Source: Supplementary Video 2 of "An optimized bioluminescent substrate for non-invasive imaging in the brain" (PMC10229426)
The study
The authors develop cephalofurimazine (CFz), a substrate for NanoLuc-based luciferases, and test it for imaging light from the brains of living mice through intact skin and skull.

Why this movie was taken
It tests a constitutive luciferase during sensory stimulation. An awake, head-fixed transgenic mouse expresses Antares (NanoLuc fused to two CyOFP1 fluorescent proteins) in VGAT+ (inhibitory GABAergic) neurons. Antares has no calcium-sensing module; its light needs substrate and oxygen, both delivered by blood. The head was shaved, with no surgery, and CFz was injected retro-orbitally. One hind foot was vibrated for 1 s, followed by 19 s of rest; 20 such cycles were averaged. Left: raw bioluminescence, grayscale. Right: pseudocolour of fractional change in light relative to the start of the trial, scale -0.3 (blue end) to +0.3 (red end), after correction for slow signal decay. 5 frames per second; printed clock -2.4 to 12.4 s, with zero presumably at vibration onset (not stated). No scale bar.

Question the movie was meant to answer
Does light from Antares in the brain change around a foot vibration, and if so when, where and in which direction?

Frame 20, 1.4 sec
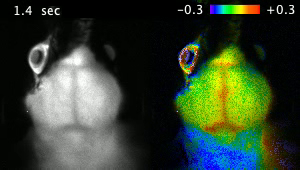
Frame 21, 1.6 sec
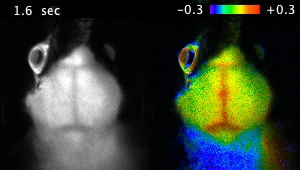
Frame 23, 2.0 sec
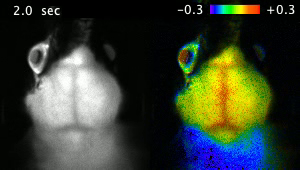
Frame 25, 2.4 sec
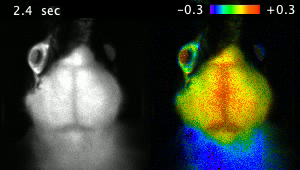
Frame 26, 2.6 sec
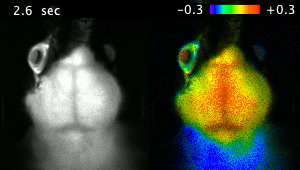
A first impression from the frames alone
The large venous sinuses brighten before the cortex they drain. Seen: at 0.8 s the gain sits on the transverse sinuses. By 1.4-1.6 s it forms a T with the sagittal sinus, brighter than neighbouring cortex, and only from about 2 s does the tissue catch up. Known: dark sinus bands probably reflect haemoglobin absorption, and large veins lose haemoglobin at locomotion onset in other mice. Fresh venous blood should normally arrive after the tissue response. Inference: rapid emptying of the sinuses, perhaps from a startle-linked change in chest or skull pressure, may uncover light from the tissue beneath. If so, this optical signal reports venous volume through intact skin. Scalp or neck movement overlaps in time and could contribute.

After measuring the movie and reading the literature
Brain's big veins lighten ahead of most cortex
In one mouse, about a second after a foot vibration starts, the dark bands thought to be the brain's largest draining veins lighten before most of the surrounding brain, which could mean they briefly hold less light-absorbing blood, but a body movement starts at the same moment and the cause was not tested.

A mouse brain lit from within by Antares shows dark bands where its great veins should lie, presumably because blood absorbs the light. The first reader saw these bands brighten before the cortex. In the one Antares movie available (one mouse, 20 trials averaged) this is real, with limits.

The transverse bands rise at 0.8 s, the posterior and middle midline band at 1.0 s, medial cortex at 1.4 s and lateral cortex at 2.0-2.2 s. The lead over lateral cortex is solid. The lead over cortex beside the midline is not: it disappears on the left at a lower threshold and is a single frame when each curve is scaled to its own peak. The sturdier fact is the excess. At 1.6 s the middle midline band is up 15% against 5-6% beside it, and no other cortical column position shows any such excess.

Movement is the obvious worry. The head shifts about half a pixel, starting in the frame in which the transverse bands brighten, and the neck darkens by 22%. A shift of that size predicts under 1% at the midline, and strong blur about 4%. After registration 7-8% remains at the middle and posterior band. So rigid motion is not the answer there. Skin sliding is not excluded, and the gain sits slightly left of the dark band. The transverse bands are too entangled with the neck to support an order among veins.

Less blood, or redder blood? One broad emission band cannot tell. Posterior transmission recovers while cortical light still climbs, which favours brief emptying and refilling. The middle and anterior excess lingers, which could be oxygenation or early midline light. I put venous emptying at about even odds; the pressure idea is untested.

The calcium-reporter movie does not repeat the order: bands and cortex rise together. It shows a weak midline excess of 3-6%, mixed with calcium light and uncorrected movement.

The paper displays the effect in Fig. 4c without comment; its supplements add nothing. Eyre and colleagues already reported an early haemoglobin fall in large midline veins at locomotion onset, and Gao and Drew reported dural constriction. What remains new is narrow: the same kind of event, possibly, over the main sinus, through skin, by bioluminescence, in one mouse. Two-wavelength imaging with trials sorted by movement would settle it.

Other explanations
1. Rigid head shift: explains at most +0.8% of the mid/posterior sagittal gain; 1-4% of the transverse gain for 0.5-1 px, and even 2 px gives 8.9% left against 14.4-14.6% measured. Under 5% as main cause of the sagittal gain.
2. Blur from averaging jittered trials or defocus: sigma 2 px gives +3.9-4.7%. Against it, eye and orbit show no added blur. For it, the sagittal and transverse windows are themselves fitted best by about 2 px, but simply because a shallower band mimics blur. About 5%.
3. Non-rigid scalp or neck movement changing the optical path: not testable here. The neck falls 22% by 2 s and borders the transverse bands, whose excess starts with movement and ends by 1.8 s. The leftward offset of the gain is a mild point for it at the midline. About 0.2 sagittal, 0.5 transverse.
4. Rising venous oxygenation (redder blood passes more orange-red light): cannot be separated without wavelengths. Posterior and transverse recovery during growing hyperaemia speaks against it; the persistent mid/anterior excess fits it. About 0.2.
5. Early light production in midline cortex: medial cortex rises early and the anterior gain is broader than the band, so it may contribute there. About 0.1.
6. Haze, offset or gamma: rejected; equally dim right lateral cortex (gray 159) does not gain at 1.0-1.4 s, and colour agrees.

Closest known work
Nearest: PMC11931294 (opened in passages), Eyre et al. 2025. Same: early haemoglobin fall in large midline veins draining to the sagittal sinus and in meningeal veins at movement onset (from about 1 s in their example), before the pial rise (from 2 s). Differs: thinned window, multi-wavelength reflectance, spontaneous locomotion, 40 mice, branch veins.

PMC4181491 (opened), Gao and Drew abstract: most dural vessels constrict during locomotion (29 vessels, -11.2%). Same direction; two-photon diameters, not sinuses.

PMC10229426: source, opened.

Left as new: appearance over the sinus trunk itself, through intact skin, in bioluminescence, in one mouse. Searches found no such report; they cover titles and abstracts of open papers only.

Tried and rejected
Rigid shift and blur simulations; haze or display nonlinearity. The groove between olfactory bulb and cortex as a third sinus: after motion correction only about 2% on the left and none on the right. The 3.4-4 s gray midline excess: saturation. A backward-running (transverse-first) wave: dropped, one frame, confounded. Independent repeat of the order in CaMBI110: failed. Registration in CaMBI110 was unreliable, with right-edge fits unstable even at 0.0 s, so its excess is not motion-corrected.

